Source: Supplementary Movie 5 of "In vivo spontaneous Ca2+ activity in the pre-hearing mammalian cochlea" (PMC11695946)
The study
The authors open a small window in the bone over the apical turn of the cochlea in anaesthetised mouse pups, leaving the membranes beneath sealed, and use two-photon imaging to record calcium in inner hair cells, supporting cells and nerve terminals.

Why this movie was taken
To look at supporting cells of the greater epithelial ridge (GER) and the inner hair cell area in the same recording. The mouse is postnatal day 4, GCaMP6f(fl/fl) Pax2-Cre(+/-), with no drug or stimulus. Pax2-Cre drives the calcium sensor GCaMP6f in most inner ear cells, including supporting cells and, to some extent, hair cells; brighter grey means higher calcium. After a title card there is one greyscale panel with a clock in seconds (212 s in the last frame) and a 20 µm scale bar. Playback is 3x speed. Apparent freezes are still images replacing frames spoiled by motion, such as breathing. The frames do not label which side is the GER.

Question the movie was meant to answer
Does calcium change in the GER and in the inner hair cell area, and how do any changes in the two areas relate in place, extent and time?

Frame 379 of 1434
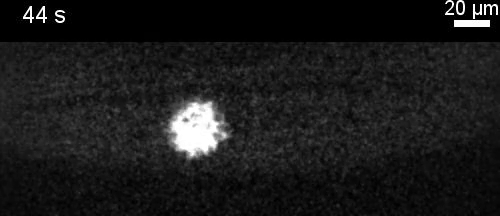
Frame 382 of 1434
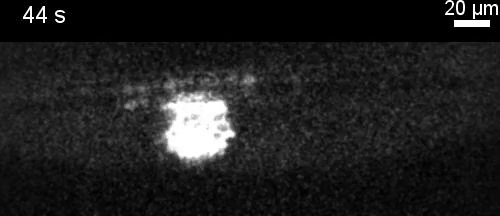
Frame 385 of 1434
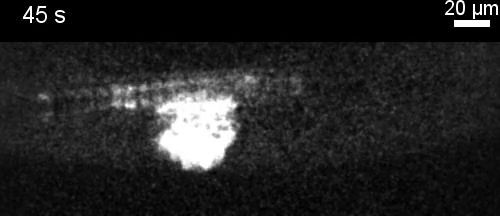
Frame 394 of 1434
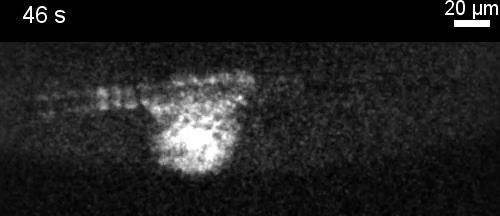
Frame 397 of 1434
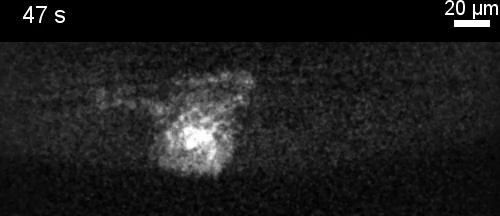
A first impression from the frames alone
Hair cell row response outruns the ridge wave, is lopsided, and ends first. At 44-46 s the row response reaches about 145-150 µm while the GER patch stays under about 50 µm. Row ends advance 25-45 µm in about half a second, against a few µm for the ridge front. At 45 s the row extends roughly 65 µm past one end of the patch but only about 35 µm past the other. It falls nearly to baseline while the ridge still glows. Speed, reach and early ending are hard to explain by supporting cell spread alone and would suit shared potassium depolarisation of hair cells (inference). The asymmetry is unexplained: it could reflect a directional potassium path, a gradient of hair cell excitability along the spiral, or uneven sensor expression.

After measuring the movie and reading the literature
Hair cell response outruns the supporting cell wave
In one burst in a living newborn mouse, a small calcium wave in supporting cells was accompanied by a longer and faster response along the neighbouring row of inner hair cells; the authors already show this very event, and its lopsided reach was clear in only one of two events.

What cannot be tested comes first. Potassium, hair cell excitability and a directional path are all untested in this movie, and no other opened movie shows ridge and hair cells in an independent recording; Movie 3 is the same recording. Everything below is one mouse and, for the main claim, one event.

Before hearing begins, calcium waves in supporting cells of the ridge excite nearby inner hair cells. At 44 s a ridge patch of 52-59 µm was accompanied by a row response of about 150 µm, stable across thresholds of 3-12 SD at frame 388. The distant signal is not drift or scattered light: it forms cell-sized columns with dark gaps. On the far left, 4 of 5 resting hair cell bodies carry the signal at their caps; one cell fails, and a cruder correlation gave no clean match. Active phalangeal cells elsewhere are thin I-shapes, unlike these columns.

The first reading overstates four points. The second multi-hair-cell event shows only a modest excess, 64 against 43 µm, and none at a strict threshold. Speed is uneven: the left end jumped 43 µm in one sample, while the right end had already jumped and then moved 3 µm. Early ending is mostly clipping: against unsaturated ridge pixels the far row falls 0.35-0.45 s sooner, and the row beside the patch no sooner. Lopsidedness, about 60 against 33 µm, is robust in the 44 s event, but the second event is inconsistent and can even reverse. Uneven sensor, focus or field edge remain the simpler account, since the right part of the field offers no clear hair cell response as a control.

One unreported detail survives in narrow form. The farthest left cell began before two nearer cells and reached half-height before four, in two renderings of the same event; two other nearer cells tie by onset. Chance firing or slow rise could explain it, and the authors already describe skipped cells.

The core is published. Fig. 5a shows this event; Fig. 5d-f report wider and about threefold faster hair cell spread over 116 and 75 events, and the Discussion suggests potassium. An earlier explant study saw hair cells 10-30 µm beyond a supporting cell wave join in. A fast stripe in supporting cells is the main rival and is disfavoured, not excluded.

Verdict: real but already reported; asymmetry and order are single-event details. The missing test is many events, both ends scored, with a hair-cell-only sensor at full frame rate.

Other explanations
(1) Scattered GER light, 2%: against, discrete columns, dark gaps, later timing. (2) Distant signal in supporting cells, such as fast 'calcium lightning' beside the hair cells (PMC13402436), 12%: for, a fast, dimmer stripe after a bright wave; against, 4 of 5 caps align with hair-cell bodies and phalangeal gaps are dark; supporting cells lying deeper cannot be excluded. (3) Asymmetry from sensor, focus or field edge: favoured; for, row sits at different levels along x, left cut by the field, second event inconsistent; against, the 44 s asymmetry is stable across 3-12 SD at its peak. (4) Early ending from saturation: mostly true; 0.9 s shrinks to 0.35-0.45 s, and to none beside the patch. (5) Order effect from slower rise or chance: by onset only 2 of 4 nearer cells are later in both renderings; skipped cells and about 27% single-cell transients are published.

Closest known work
PMC11695946 (source, opened): reports reach and speed, shows this event. PMC6077211 (passages opened): nearest other paper; in explants, three hair cells 10-30 µm away from a supporting cell wave burst with the others, suggesting direct coupling between hair cells; same idea, but ex vivo, shorter reach, one-sided example not analysed as such. PMC13237392 (review, passages opened): repeats the source result, potassium proposed, mechanism unknown. PMC13402436 (passages opened): fast stripe parallel to hair cells, but in supporting cells, ex vivo. PMC7015667: supporting-cell potassium release and clearance. PMC6262317: synchrony falls with distance and with loss of phalangeal cells. PMC7618385: wave shape under anaesthetics. What is left as new: measured side-to-side reach and firing order for one event.

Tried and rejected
Scattered light and drift. Phalangeal identity of far columns (disfavoured, 4 of 5 cells). Whole-height phase correlation (no clean phase). Movie 3 as a replicate (same recording). 'Second event leans the same way' (withdrawn: threshold and frame dependent). 'Fired before four nearer cells' (narrowed to two by onset). 'Ends first' as a large effect (mostly saturation). Movie 2 for firing order (too coarse). Searches found no in vivo report of lopsided reach or firing order; they cover open papers, titles and abstracts only.

